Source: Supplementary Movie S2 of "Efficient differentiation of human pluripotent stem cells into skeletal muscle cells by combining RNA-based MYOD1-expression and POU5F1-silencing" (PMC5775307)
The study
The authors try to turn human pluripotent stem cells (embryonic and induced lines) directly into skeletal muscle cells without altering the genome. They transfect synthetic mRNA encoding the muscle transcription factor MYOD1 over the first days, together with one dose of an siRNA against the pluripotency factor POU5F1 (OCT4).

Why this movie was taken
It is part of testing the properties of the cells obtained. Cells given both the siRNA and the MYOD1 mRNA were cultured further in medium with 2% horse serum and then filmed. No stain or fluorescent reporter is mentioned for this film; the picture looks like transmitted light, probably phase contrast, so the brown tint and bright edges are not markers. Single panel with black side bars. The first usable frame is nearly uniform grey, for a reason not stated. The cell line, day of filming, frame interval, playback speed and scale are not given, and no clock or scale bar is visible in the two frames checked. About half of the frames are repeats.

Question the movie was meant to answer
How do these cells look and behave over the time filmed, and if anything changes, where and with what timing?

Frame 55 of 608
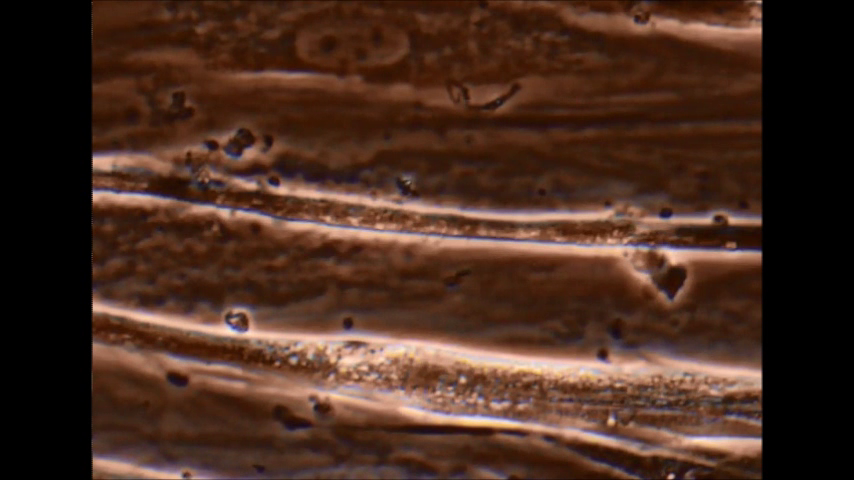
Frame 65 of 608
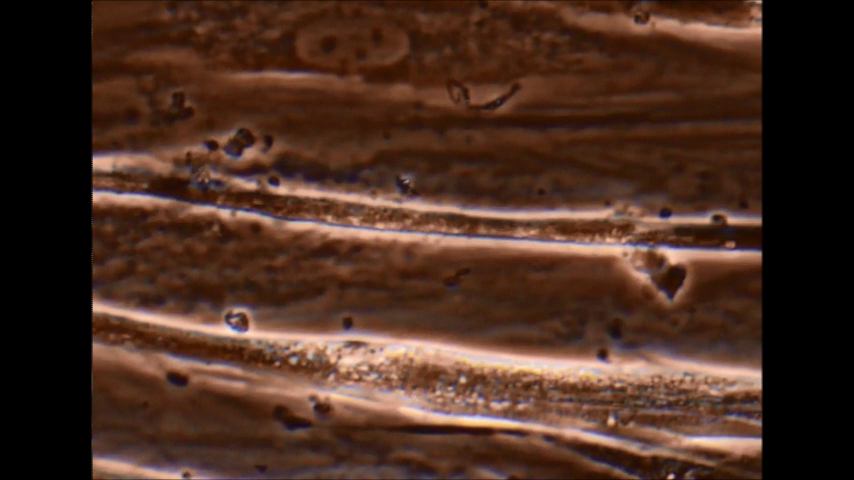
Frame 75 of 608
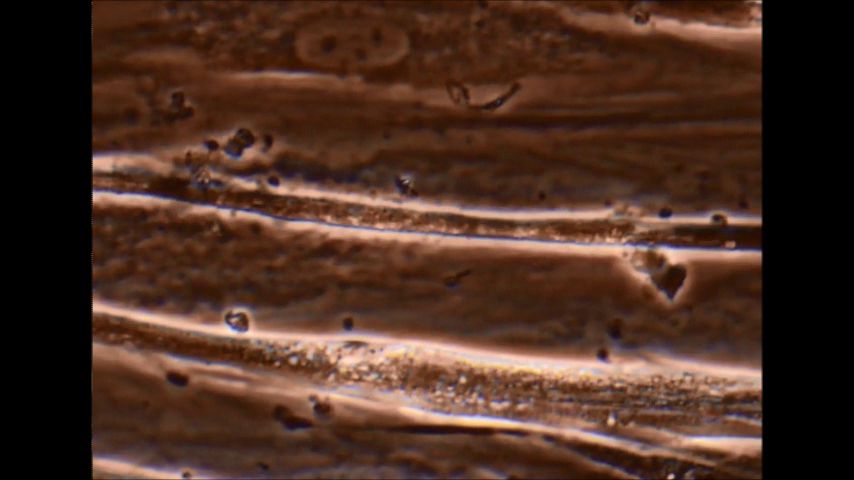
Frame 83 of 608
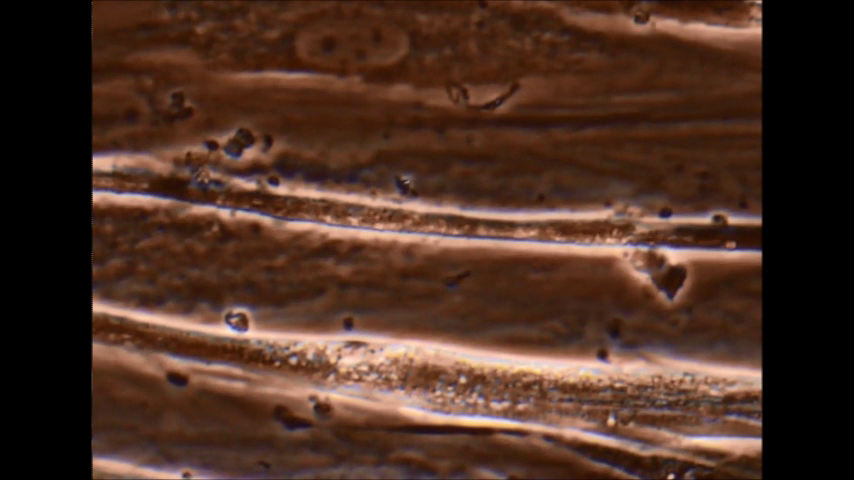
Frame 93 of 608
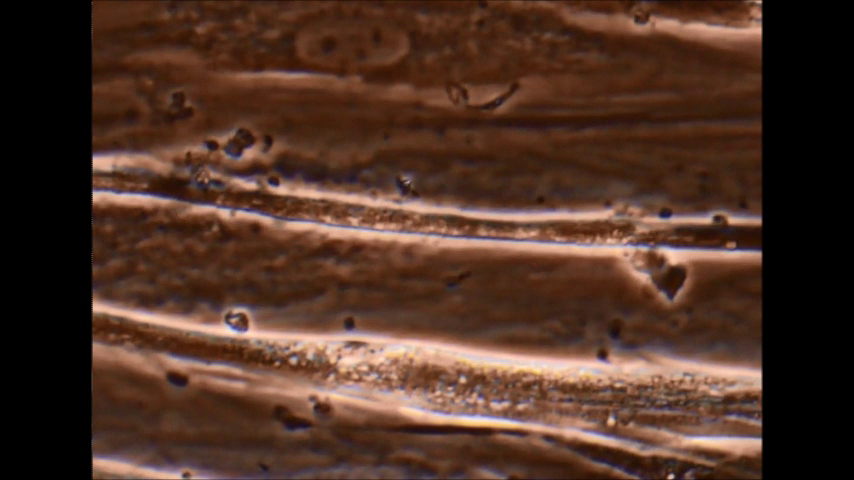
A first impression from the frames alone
One of two neighbouring fibres twitches eight times while the other stays silent. Seen: the notes track eight abrupt swings of the upper fibre with slow returns, starting near frames 58, 131, 197, 264, 338, 412, 476 and 555. Granules and attached bodies converge along the fibre, while the lower fibre and the nucleus stay still. The shift is about a sixteenth of the fibre's width, so it is barely visible in the contact sheets. Known: active shortening after a calcium rise, then slower calcium removal, gives this shape. Inference: the two cells are not electrically or mechanically coupled, and transient MYOD1 mRNA plus POU5F1 siRNA left unequal functional maturity, or one fibre is simply not firing. The background does not mention contraction.

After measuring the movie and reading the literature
One muscle fibre twitches; its neighbour stays still
In one film of human stem cells turned into muscle, one fibre twitches eight times at a nearly regular rhythm while the single fibre lying beside it does not move measurably.

The cause of the neighbour's silence is untested: there is no stain, calcium signal, stimulation or second pair. What is seen is one fibre beating beside one that does not.

The movie shows two roughly parallel thick fibres among flat cells. The first reader said that the upper fibre twitches eight times while the lower stays silent. The pixels confirm it. Onsets fall at frames 59, 131, 197, 265, 339, 413, 477 and 555, each within a frame of those reported. Intervals average 71 frames with 7% variation. Each beat moves the middle of the fibre 1.65-1.75 px sideways, about a fourteenth of its width. The frame interval is unknown, so there is no rate in seconds.

The motion looks like active tension. The two visible ends approach each other, attached bodies ride along, and the S-bend is pulled straighter. Stage or focus movement would not do this; the nucleus and resting debris stay within 0.03 px, and the beats are out of step with the 60-frame codec refresh. A pull from outside the field is unlikely but not excluded, since both ends leave the view and no net shortening could be measured.

The lower fibre followed 0 of 8 beats in 4 of 4 patches. After drift, about 0.01 px or less remains, and no jump exceeds 0.06 px. An injected 0.1 px shift was recovered in all four patches. One result tempers this: the flat cells bordering the upper fibre shift by up to 0.2 px, fading with distance. That may be halo or true drag; either way it does not reach the lower fibre.

The interpretation is partly supported. No movement is passed on to this neighbour. Electrical isolation is not shown: a current too weak to fire the neighbour, as modelled for rat myotubes, would look the same. Unequal maturity left by the mRNA and siRNA is a guess. The lower structure may be resting, immature, clamped or degenerating.

The source paper states spontaneous contraction and cites this film, without rate, fraction or silent neighbour. Figures 3 and 5 and the supplement add no contraction data. Its staining leaves 16-36% of cells myosin-negative at day 5, so unequal cells are plausible. Spontaneous twitching of cultured myotubes is well known, and independent neighbours are already expected. Movie S1 cannot test repetition.

Verdict: real and cleanly measured, but ordinary. This film shows one beating fibre beside a still one, not a field of beating muscle.

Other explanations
1) Stage, focus or codec jump: about 1%. Nucleus and debris stay within 0.03 px, the two ends move in opposite directions, beats are out of step with the 60-frame refresh.
2) Upper fibre pulled passively by a contracting cell outside the field: about 4%. For: largest axial motion is at the right edge and both ends leave the field; straightening alone adds some axial motion; no net shortening could be measured (623.5 to 623.3 px). Against: left and right stretches converge inside the view.
3) Lower fibre contracts but is firmly held: about 10-15%. Against: its granules move about 0.01 px or less after drift, where 0.1 px is recovered. Very small strain, or force without movement, cannot be excluded.
4) Lower structure is degenerating or is not one myotube: about 15-20%. It is bright and granular, with no striation resolved; no stain.
5) Lower fibre beats more rarely than the film is long: cannot be excluded; counted under 'not firing'.
6) Weak electrical coupling below firing threshold, as proposed for rat myotubes: cannot be excluded, so silence does not show electrical isolation.

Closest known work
Nearest: PMC5095645 (passages opened), rat primary myotubes. Same: spontaneous contraction; it cites the 'expected electrical independence of mature myotubes' and models one myotube whose current is too small to fire its neighbour, so a firing cell beside a silent one is already covered. Differs: it found concomitant bursts in most cultures; rat, electrodes, no motion tracking.
PMC5775307 (source, opened): same film, reports spontaneous contraction, not the unequal pair.
PMC7712960 (opened): human iPSC myotubes contract spontaneously and when stimulated; small-molecule protocol; no silent-neighbour analysis in the passages read.
PMC4672046 (opened): spontaneously contracting myotubes from human ESC/iPSC; no pairwise comparison found.
PMC9189389 (opened): self-contraction of iPSC myotubes from day 14.
PMC4574010 (opened): regular spontaneous contractions in pig myotubes.
PMC7411013 (opened): C2C12 contractions looked more concerted on softer gels; qualitative.
PMC10427763 (opened): contraction heterogeneous along one muscle cell.
PMC3534077 (abstract only): about 80% of electrically paced C2C12 myotubes contract.
Opened without a relevant passage: PMC8647380, PMC10213064, PMC4642533.
Left as new: only the measured motion of one active/silent pair in this protocol. I did not find a paper that shows exactly such a pair; 7 searches were made.

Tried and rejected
Drift, focus and codec refresh as cause: rejected. Hidden or unsynchronised beats in the lower fibre: none above 0.06 px; my first limit of 0.03 px was too tight and is corrected. Two of the largest jumps in one lower patch (ending at frames 57 and 131) fall at or beside beats 1 and 2, but the patch shows no consistent shift over the 8 beats.
Measurements against the reading: (a) flat-cell strips beside the upper fibre do move by up to 0.2 px with the beats, so the surround is not fully still; halo or real drag cannot be told apart. (b) Debris at the top right correlated weakly with the beats (y, r=0.35, shift p=0.04, slope 0.013), but its mean shift is -0.005 px; one hit among many tests. (c) Net outline shortening is about 0.2 px in 623, too small to trust, so no strain is claimed. (d) Curvature explains only part of the sideways shift (r=0.71).
Lower strands and the top-right and bottom-left fibre edges: means at most 0.03 px. Loose particles and the curved debris move erratically and were not used. No trend in beat size. First S1 run failed and was repeated.

